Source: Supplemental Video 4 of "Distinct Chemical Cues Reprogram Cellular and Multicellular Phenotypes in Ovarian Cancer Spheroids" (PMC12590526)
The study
The authors grow human ovarian cancer cells (OVCAR-3) in non-adherent suspension culture, where they form solid clusters ("moruloids") and later hollow spheroids with a central fluid-filled lumen ("blastuloids"). They change the chemistry of the medium, including calcium availability and pH, and follow the structure of the spheroids by live imaging.

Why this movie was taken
It is the acidic-medium test. Blastuloids that already had well-formed lumens were kept in medium brought to about pH 6 with 30 mM HCl. The cells constitutively express E-cadherin fused to GFP (green), which localizes to cell-cell junctions and lets cell shapes be seen; the dark central space enclosed by the green cell layer is the lumen. Single panel, live fluorescence imaging at 37 °C. The printed clock runs from 0 to 15 hr over 478 frames, on average about 1.9 min apart if evenly spaced. Scale bar 25 µm.

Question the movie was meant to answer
How do the lumen, overall shape and cell layer of a blastuloid behave over many hours in acidic medium?

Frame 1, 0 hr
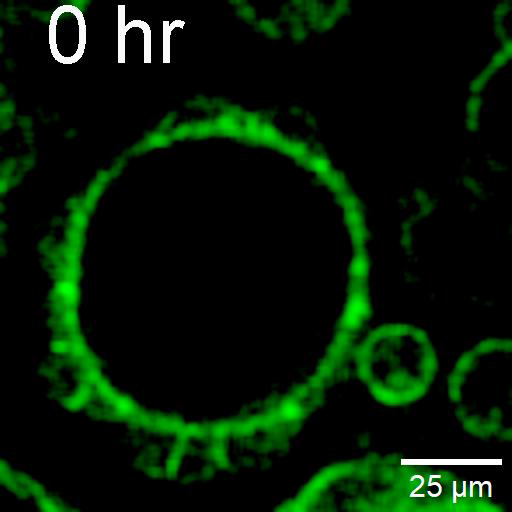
This blastuloid is a closed epithelial shell of OVCAR-3 cells around a fluid-filled lumen, and at 0 hr it is intact and inflated. E-cadherin-GFP traces an unbroken ring around a nearly circular cavity about 70 µm wide. The smooth inner contour suggests that fluid pressure is stretching the wall, though pressure is not measured here. Much of the wall is only a few micrometres thick, so those cells are probably flattened. Along the bottom and lower left, cells bulge outward, and E-cadherin-rich contacts run between them like spokes, so the layer is uneven. A small round body, about 20 µm across and probably one cell or a tiny cluster, touches the outside.

In earlier work on OVCAR-3 blastuloids, tight-junction proteins lined both the outer and lumen-facing sides, collagen IV and laminin coated the outside, the cells did not migrate past one another, and the lumen fluctuated in size over time (PMC8358442). An inflated lumen is therefore normally one phase of a changing structure. E-cadherin adhesion needs bound calcium, which acidity could weaken, and low pH can also disturb ion transport and contractility. At about pH 6 the shell might collapse, keep fluctuating, or stay as it is. Nothing here yet shows damage, and this single optical section cannot exclude leaks elsewhere.

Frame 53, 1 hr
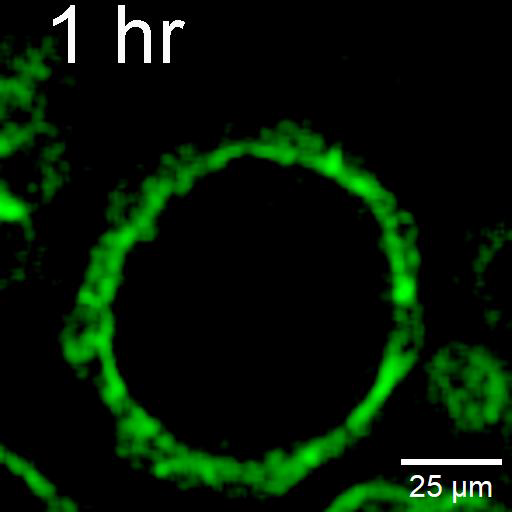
The blastuloid does not deflate over roughly the first hour and a half in acidic medium; its lumen enlarges as its lower wall flattens. The cavity grows from about 69 by 71 µm to about 71 by 77 µm within some 45 minutes, a gain of 8-9% in sectioned area, and most of that remains at the end. Early on, the cells bulging from the bottom lose their domes and spoke-like contacts and become a smoother band. Contacts along the bottom and left travel about 25-35° up the left side, while those on the right shift only a few degrees, so this is not simple rotation. Fluid entry stretching the domed cells would fit; a tilt bringing other cells into the section could also contribute.

At the upper left, the very thin wall looks broken over about 5 µm at around 20-25 minutes, then rejoins as a faint strand and slowly thickens. The lumen grows throughout, so a thin, weakly labelled cell is likelier than a breach.

The small body has separated from the wall, so any attachment was weak. Its rim has given way to diffuse, patchy signal at similar width, meaning either a section grazing its surface or E-cadherin redistribution.

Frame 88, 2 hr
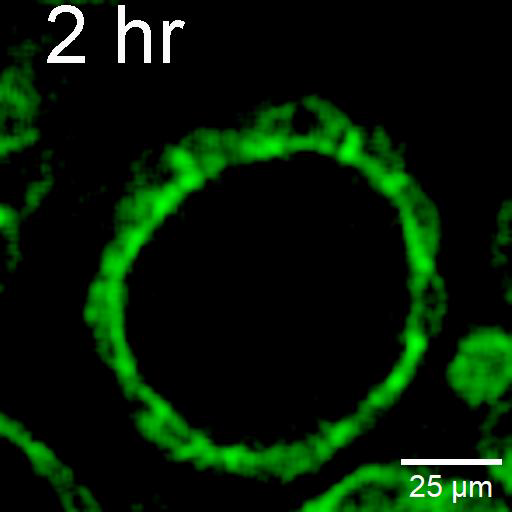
The blastuloid keeps its fluid while it rocks as one body. In the first half hour, E-cadherin-rich contacts all round the ring turn the same way by about 10°, then return over the next 40 minutes. Every part of the wall shares the swing and reverses it, so neighbours stay joined and passive movement in the medium is likelier than collective migration. The lumen remains about 70 by 73 µm near the end of the third hour, although the clock still reads 2. Whatever fluid it gains or loses is roughly balanced.

The inner contour is smoother, and several cells now bulge outward, most clearly one at the top whose domed rim encloses an unlabelled interior. E-cadherin-GFP is strongest along the lumen-facing side and at spots between neighbours, so cells probably stay anchored there while their outer surfaces round up. Local contraction or cell swelling could do this, as could a shift in section. The weakly labelled stretch on the right resolves into a thin-rimmed cell, supporting an intact wall there.

The small body's rim came and went repeatedly, which favours changing section level over the E-cadherin redistribution suggested earlier.

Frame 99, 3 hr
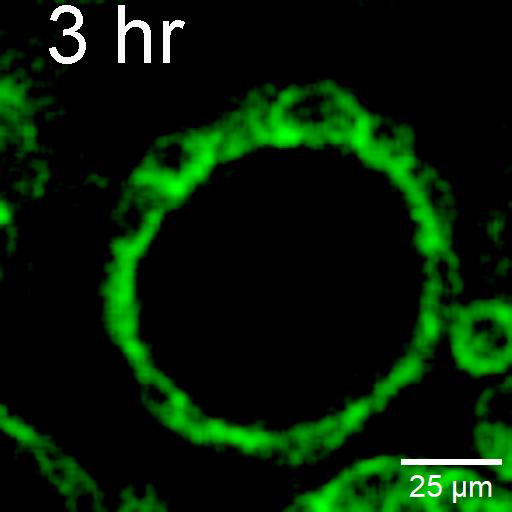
The blastuloid keeps its lumen sealed enough to hold its volume, while more of its cells bulge outward. The cavity is about 71 by 70 µm, a difference from earlier too small to call shrinkage. This interval is probably only about 20 minutes, so it tests short-term stability rather than a full extra hour of acid.

Cells along the upper wall now show clearer domes, with E-cadherin-GFP outlining unlabelled interiors and strong contacts between neighbours. Their lumen-facing sides remain in line, so the cells probably stay joined there while their free outer surfaces round up. Higher cortical tension or swelling could cause this, though drift into a different section could also make the outlines clearer.

On the right, the thin-rimmed cell's outer edge breaks up and then reappears, and the inner wall beneath it thins briefly without the cavity collapsing, so no lasting breach is evident. The small body regains its rim, supporting a section-level effect, and comes back against this part of the wall; proximity alone does not show adhesion.

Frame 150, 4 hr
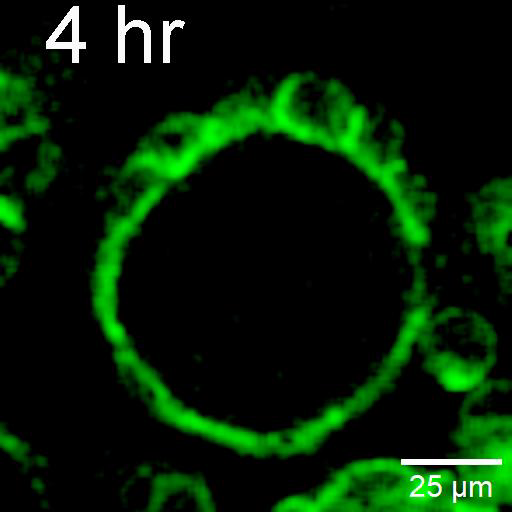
The blastuloid keeps its lumen inflated, and its lower and left walls become thinner and more evenly curved. The cavity is about 73 by 74 µm, slightly larger than before but within the earlier range. The kink in the inner contour at the upper left straightens, as expected if fluid pressure keeps a flexible wall taut, although a section nearer the equator could look similar.

Upper cells remain domed outward, and strong E-cadherin contacts stand like spokes between them. These are different cells from those that had spokes along the bottom at the start: contacts have shifted by a few tens of degrees at most, so doming appears at the top while the bottom stays flat. Cell shape therefore varies from place to place round one shell.

On the right, the thin-rimmed cell loses its outer outline, and the weakly labelled stretch lengthens to about 13 µm, roughly one cell wide, fading almost to a gap and then to a faint strand. The cavity does not deflate, so this stretch is probably very thin, weakly labelled or out of plane rather than freely leaking.

The small body meets the wall just below, its E-cadherin persistently concentrated in a crescent on the far side; redistribution or rotation could explain this.

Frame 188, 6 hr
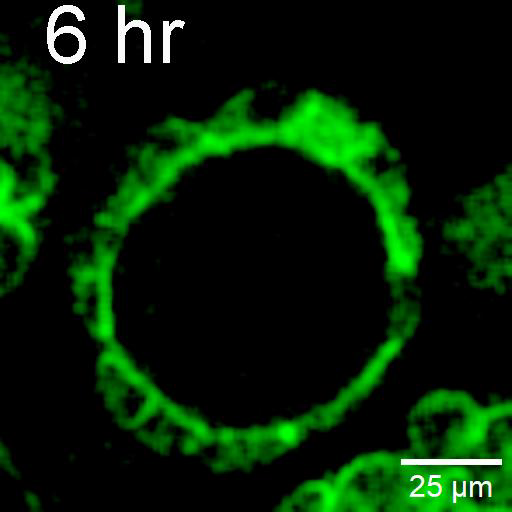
The blastuloid's cell layer thickens around a slightly smaller lumen. The cavity is now about 69 by 70 µm, down from 73-75 µm but only at the lower edge of its earlier range, so sustained fluid loss is not established. The outer diameter does not shrink with it: cells along the left and lower-left wall, previously flattened into a thin band, gradually become domes with E-cadherin-rich contacts between them. Less wall stretch, contraction or cell swelling could explain this; an oblique section would also thicken the wall.

On the right, the faint stretch looks almost open for much of the interval, then a thin-rimmed cell bridges it. With no abrupt collapse, a poorly labelled or out-of-plane cell remains likelier than a large breach.

E-cadherin-GFP finally fills the dome at the top, probably a section grazing its membranes. The small body leaves the wall, its crescent evens into a rim, and it meets a neighbouring cluster at a bright edge, possibly a new contact.

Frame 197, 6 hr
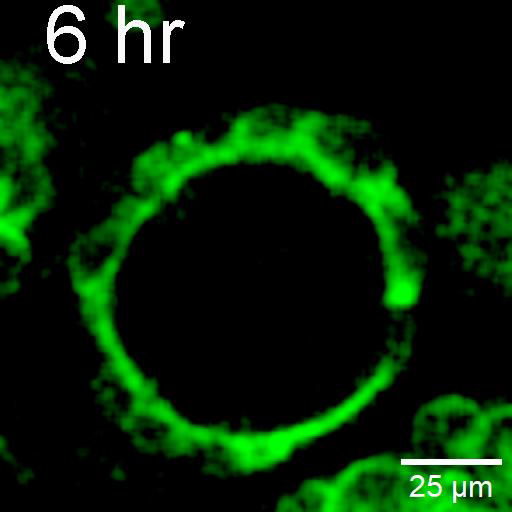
The blastuloid probably turns as one unit while its lumen edges smaller. E-cadherin-rich junctions on the right slide down, those at the bottom move left, and a contact on the left moves up, a consistent turn of roughly 10° in probably under half an hour. Neighbouring clusters stay nearly still, so this is not simply drift of the field. Other epithelial spheroids rotate by collective migration, but passive turning in the medium would look similar.

The cavity narrows to about 66-67 µm, just below its earlier range. The contour stays smooth, so slow fluid loss or a shifted section is likelier than sudden leakage.

The weakly labelled stretch on the right travels with the compact E-cadherin spot beside it and retains two faint rims, supporting a real, poorly labelled cell rather than a breach. At the top, the signal-filled dome resolves into cells separated by a spoke-like contact, supporting the grazing-section explanation.

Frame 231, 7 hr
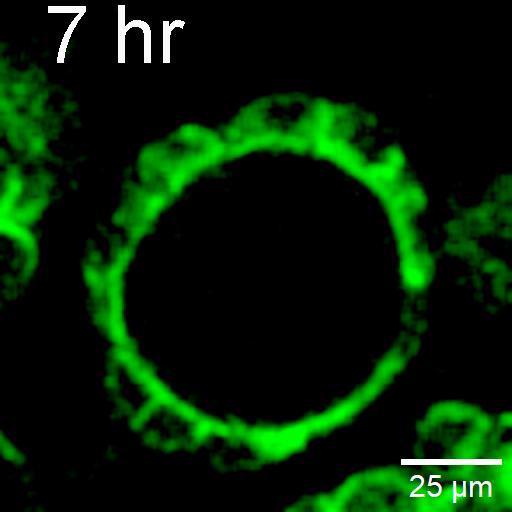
The blastuloid stops losing volume in this section, and its outer cells round up more clearly around a still-inflated lumen. The cavity measures about 67-69 µm, so the previous slight narrowing has not continued, and more than seven hours of acid have not caused progressive collapse.

Along the lower-left wall, cells resolve into domes with unlabelled interiors, separated by E-cadherin-rich spokes, while a continuous band joins their lumen-facing sides. The top cells also dome outward again. This strengthens the idea that adhesion holds the inner surface together while free outer surfaces bulge, through cortical tension or swelling, although a more equatorial section would also sharpen these outlines.

The earlier turn does not persist: the compact E-cadherin spot on the right moves slightly back up and the bottom junction back to the right, a few degrees at most. Passive rocking now seems likelier than sustained collective rotation. The weakly labelled stretch still follows that spot, its faint rims coming and going without deflation, which argues against a large breach.

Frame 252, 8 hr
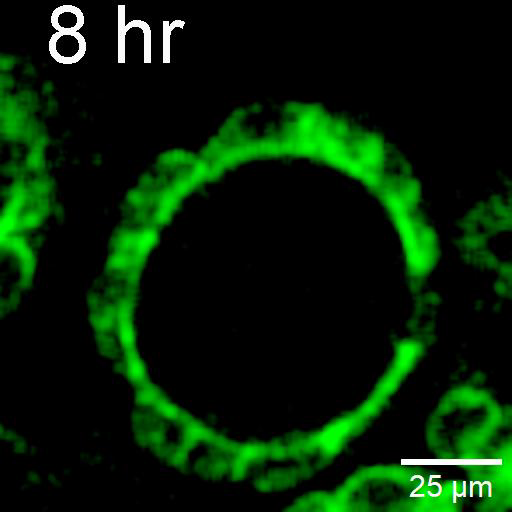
The blastuloid turns back the other way, undoing roughly the 10° turn seen earlier, without losing its fluid. The lower E-cadherin-rich junction travels steadily toward the right-hand wall, while the compact spot there rises relative to the shell's centre and the top contact shifts left. This reversal supports passive rocking over sustained collective rotation. The lower junction shifts more than the top contact, so some neighbours may also slide past each other, or the shell may be tilting.

The lumen stays about 68-70 µm across, so eight hours of acid have still not caused net deflation. Along the lower wall, more cells stand out as domes joined along their lumen-facing sides, which is consistent with rounding but could also reflect different cells entering the section.

The weakly labelled stretch is carried round with its bright neighbours and keeps faint rims. The wall just below it now ends in a blunt E-cadherin-rich spot, probably its junction with that poorly labelled cell rather than the torn edge of a breach.

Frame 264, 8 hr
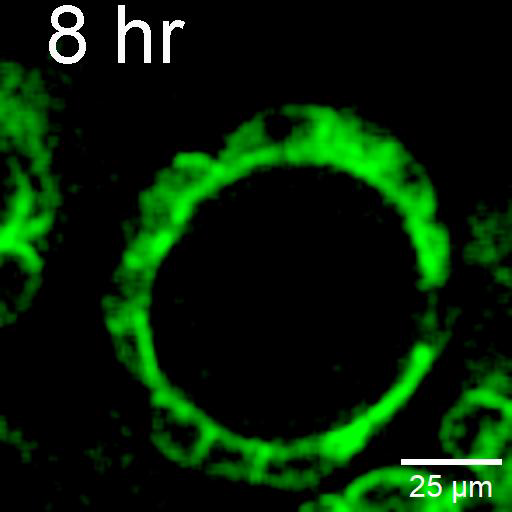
The blastuloid holds steady over this interval of probably a little over 20 minutes: it keeps its lumen at about 67-68 µm, within measurement scatter of before, so fluid gain and loss still look balanced. The latest turn has stopped. The lower E-cadherin-rich junction stays put relative to the shell's centre and the top contact slips back only slightly, while the whole spheroid drifts along with its neighbours. This fits passive movement in the medium.

Cells along the lower wall now stand out as a row of chambers, with E-cadherin-GFP on their lumen-facing sides, on the spokes between them and more faintly on their outer edges. Their mutual contacts therefore persist in acid, although a better-placed section may be sharpening them.

On the right, the poorly labelled cell shows two rims, then breaks into patches and ends as a faint strand. Its bright neighbours stay about 15-17 µm apart, with no sign of a widening tear; a cell lying partly out of plane remains likelier.

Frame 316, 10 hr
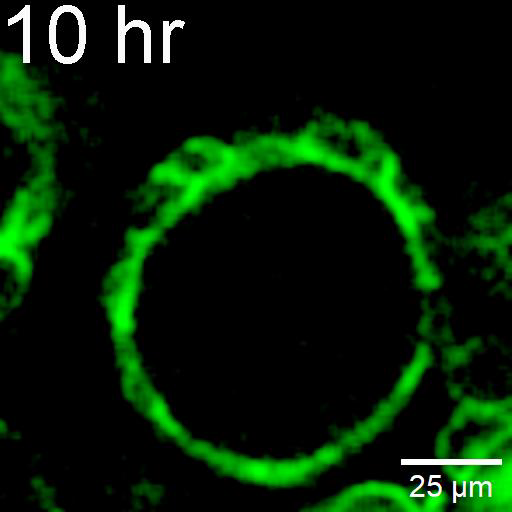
The blastuloid's lower wall returns to a thin, taut-looking band while its lumen regains size, so the domed cell shape there was not a lasting response to acid. The cavity grows from about 67-68 µm to 70 by 73 µm, close to its 4 hr size. Most of the change comes within about 12 minutes while the clock reads 9 hr: chambers and E-cadherin-rich spokes blur and shrink, then give way to a narrow, continuous band as the sectioned lumen gains about 7% in area. Fluid gain stretching and flattening these cells would couple a wider lumen to a thinner wall, much as in the first hour. So abrupt a change also suits a tilt of this shell toward a more equatorial section; neighbouring clusters below do not change with it, so the focus did not simply jump. The lower bright junction dims but stays within a few degrees of its place, while a different stretch farther left becomes the brightest part of the lower wall.

Upper cells still bulge outward, with contacts between them, so flattening is local. On the right, the poorly labelled cell keeps two faint rims across about 13-15 µm, and the lumen's expansion argues further against a large leak there. A faint, ring-like body now lies beside it, without clear evidence of adhesion.

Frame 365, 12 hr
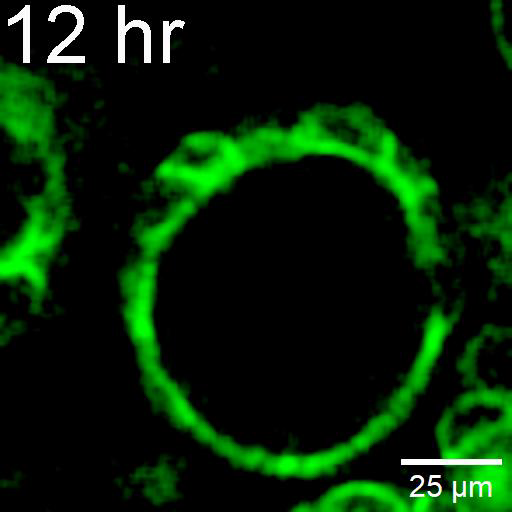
The blastuloid keeps its fluid through about 12 hr of acid, but its lumen becomes slightly oval. Its height stays near 74 µm while its width eases from about 71 to 67-69 µm, so this is mostly a modest shape change, from uneven wall tension or a tilted section, rather than deflation. The lower wall stays a narrow band, so the flattening that followed the loss of the domes has lasted.

The E-cadherin-rich junctions at the left and bottom, the upper domes and the poorly labelled stretch all shift the same way round the shell's centre, by only a few degrees. The cells therefore keep their neighbours as the shell turns, probably passively.

On the right, the poorly labelled cell becomes a clear, outward-bulging chamber around 11 hr, with rims joined to both neighbours, then fades to faint patches. This is the strongest evidence yet for a bridging cell that is often thin or out of plane. Its neighbours stay about 13 µm apart throughout, as they have for hours, so no tear is widening and the cell still holds its place in the wall. The ring-like body moves away without pulling the wall.

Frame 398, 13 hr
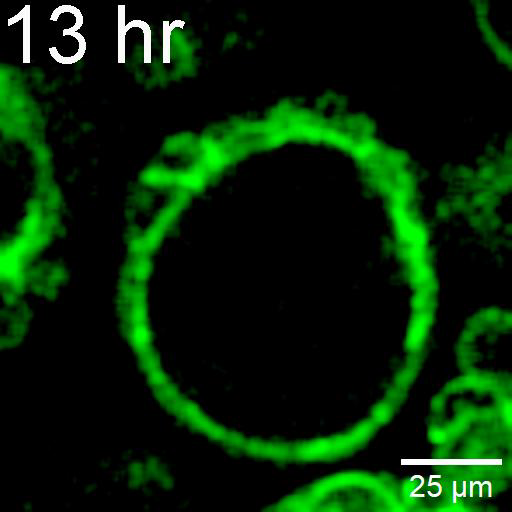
The blastuloid closes its wall over the poorly labelled cell on the right. For hours that cell held its neighbours about 12-14 µm apart; now the space shrinks from about 12 µm to nothing in roughly 20 minutes, and strongly labelled wall runs through its place by 13 hr. As it narrows, a small chamber with two rims appears, its inner rim bows into the lumen, and the neighbours meet along its outer side. A small bump remains on the lumen side of the closed seam. The simplest reading is that the neighbours converge beneath this cell and displace it inward, as in cell extrusion, which in other epithelia removes a cell while keeping the barrier (PMC10482390). A tilt could also have carried it out of plane: the large upper-right dome gives way to small bumps in the same period, so the section probably changed somewhat.

Contacts all round the ring turn the same way, by about 9-14° along the bottom and lower right but only about 3° at the upper right, so the lower wall closes on a nearly stationary upper edge.

The lumen becomes more oval, its height still about 74 µm but its width now about 64-66 µm, and the narrowing comes mostly with this closure. Losing a cell's length from the ring would do this without deflation.

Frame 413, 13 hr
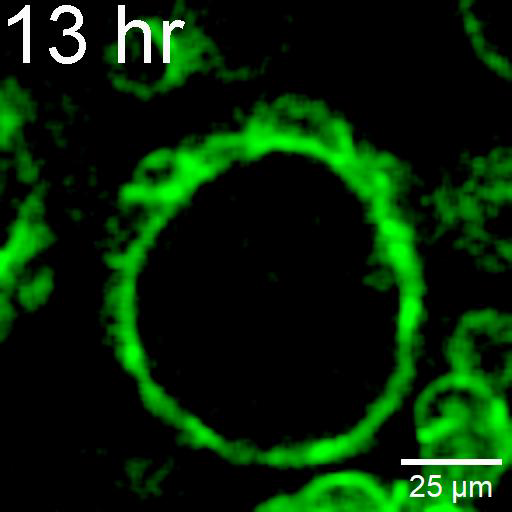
The blastuloid keeps its fluid and its oval shape while the whole shell turns slightly. The lumen is still about 74 µm high and 65 µm wide, so over roughly half an hour the narrowing has not continued. E-cadherin-rich junctions at the left move down, those at the bottom move right, those at the right move up and the upper-left dome moves left and down, a coherent turn of a few degrees, up to about 9°. Neighbours thus stay joined as the shell rotates, in the direction of the 8 hr turn, which fits passive rocking. The large upper-right dome re-forms above an unbroken lumen-facing band, so its loss was reversible or section-dependent.

On the right wall, the bump left where the poorly labelled cell was closed over grows into a faint, roughly 7 µm body that bears E-cadherin and projects into the lumen. It fades and returns, probably as it crosses the section. Its place on the lumen side of the new seam makes the displaced cell, or a bleb or fragment of it, the likeliest identity, though nothing marks the cell directly. The wall beneath remains closed, so the neighbours hold the seal without it.

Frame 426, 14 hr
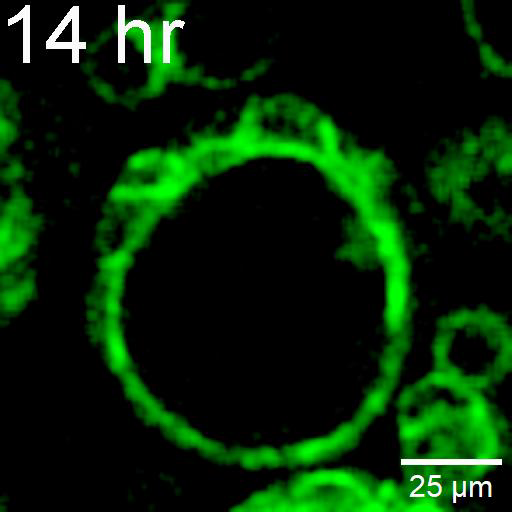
The blastuloid still keeps its fluid near 14 hr, so acid has not caused a visible late collapse. Its lumen measures about 66 by 73 µm, within scatter of before, and E-cadherin-GFP still forms a closed ring around it. The oval is therefore stable rather than progressive.

The inward projection on the right wall now spans roughly 10 µm, broad-based and close to cell size. It fades, briefly shows a rim around a darker interior, then fills with granular signal, as expected if the section passes through and then grazes a membrane-bound body. That makes a bulging or extruding cell, or a large bleb, likelier than a loose fragment, but not proven. The wall behind it stays strongly labelled and closed.

This body and the adjacent E-cadherin-rich segment shift upward by several micrometres, while the left and bottom junctions barely move. That favours tilt or local sliding over whole-shell rotation. At the upper left, a cell domes outward between two contacts, so adhesion there persists.

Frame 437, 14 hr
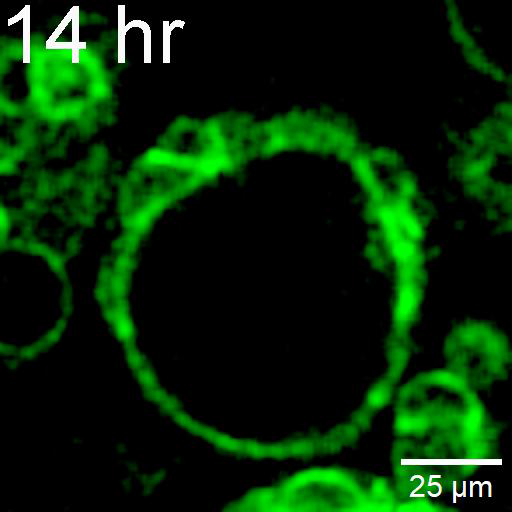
The blastuloid keeps its fluid, while its upper wall swings round with its cell contacts intact. The lumen stays about 65 by 72 µm inside a closed E-cadherin ring, so acid still causes no visible deflation. After little early movement, most of the turn comes at the end, probably within a few minutes: the strong upper-left contact moves up and right by about 12-13°, carrying the cells on either side of it. The side junctions shift only a few degrees, so tilt probably accompanies rotation. The direction reverses the 13 hr turn, and a hollow neighbour arrives on the left as other clusters shift, favouring passive jostling over collective migration.

The top dome becomes granular as a domed cell appears to its right, which also suits a new section. The inward projection fluctuates and ends as a smaller bump against the closed wall, with no free fragment visible in the lumen. Bleb retraction or a changed section could explain this; completed extrusion is unsupported.

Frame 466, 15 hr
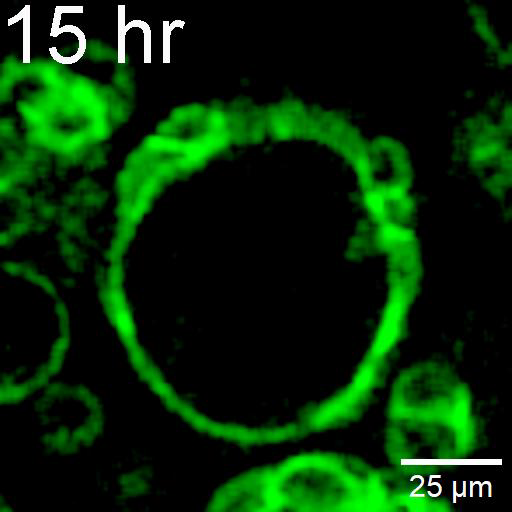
The blastuloid keeps its fluid at the printed 15 hr, so acid has still produced no visible collapse. The lumen measures about 66 by 72 µm, unchanged within scatter, inside a closed E-cadherin ring.

Individual cells change appearance without parting. On the upper right, a crowded stretch of wall resolves into two outward-bulging chambers separated by E-cadherin-rich contacts, so adhesion there persists. At the upper left, the cell beside the strong, nearly stationary contact fills with signal and then flattens, as expected if the section grazes its membranes, though real flattening is possible. Along the lower right, the compact junction blends into a longer, strongly labelled band. E-cadherin could be redistributing, but a slight tilt would more simply explain all three changes.

The inward projection repeatedly fades and enlarges, ending about 10 µm long and still joined to a closed wall. Its earlier reduction was therefore not lasting bleb retraction; an attached bulge crossing the section is likelier, and completed extrusion remains unsupported.

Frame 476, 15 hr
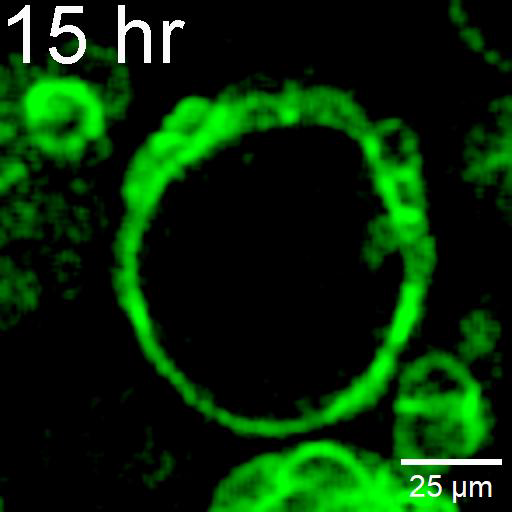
The blastuloid nears the end of the recording still sealed well enough to hold its fluid: over probably about 20 minutes its lumen stays at about 65 by 72 µm inside a closed E-cadherin ring. More than 15 hr of acid have therefore left it slightly oval but have not collapsed it, although one section cannot exclude small leaks or slower damage.

On the upper right, the two outward-bulging cells keep their E-cadherin-rich contacts and shared lumen-facing band as the shell drifts several micrometres, so their adhesion persists. The inward projection changes outline repeatedly but travels with the same bright junction and remains about 10 µm long. That supports an attached cell or large bleb. A speck of about 2 µm appears in the lumen late, too small and brief to show completed extrusion.

The upper-left cell again fills with signal, while the hollow neighbour on the left fades away. Shifting section levels explain both more simply than E-cadherin redistribution or a neighbour's collapse.

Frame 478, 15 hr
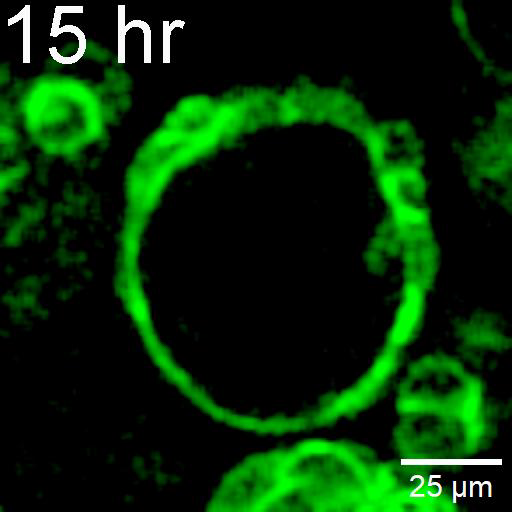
The blastuloid does not measurably change over these last two frames, probably about four minutes. It keeps its lumen at about 65 by 73 µm within a closed E-cadherin ring, so its fluid balance and wall adhesion still hold as the recording ends.

On the upper right, the lower of the two outward-bulging cells shows a clearer rim around its unlabelled interior. The upper-left cells also regain some internal outline. Both changes are small enough to be a slight shift of section, and neither cell loses its neighbours. The inward projection alters its outline but stays joined to the closed wall, while the tiny speck in the lumen nearly vanishes, so completed extrusion is still unsupported.

Over more than 15 hr near pH 6, this blastuloid became modestly oval without ever collapsing and refilling. That stillness is the notable result: in the same study's untreated E-cadherin-GFP blastuloids, lumens shrink to about half their diameter and partly refill within hours. Here the sectioned lumen's mean diameter stayed between about 67 and 73 µm, so acid probably suppresses the usual cycle. The oval shape itself cannot be attributed to acid.

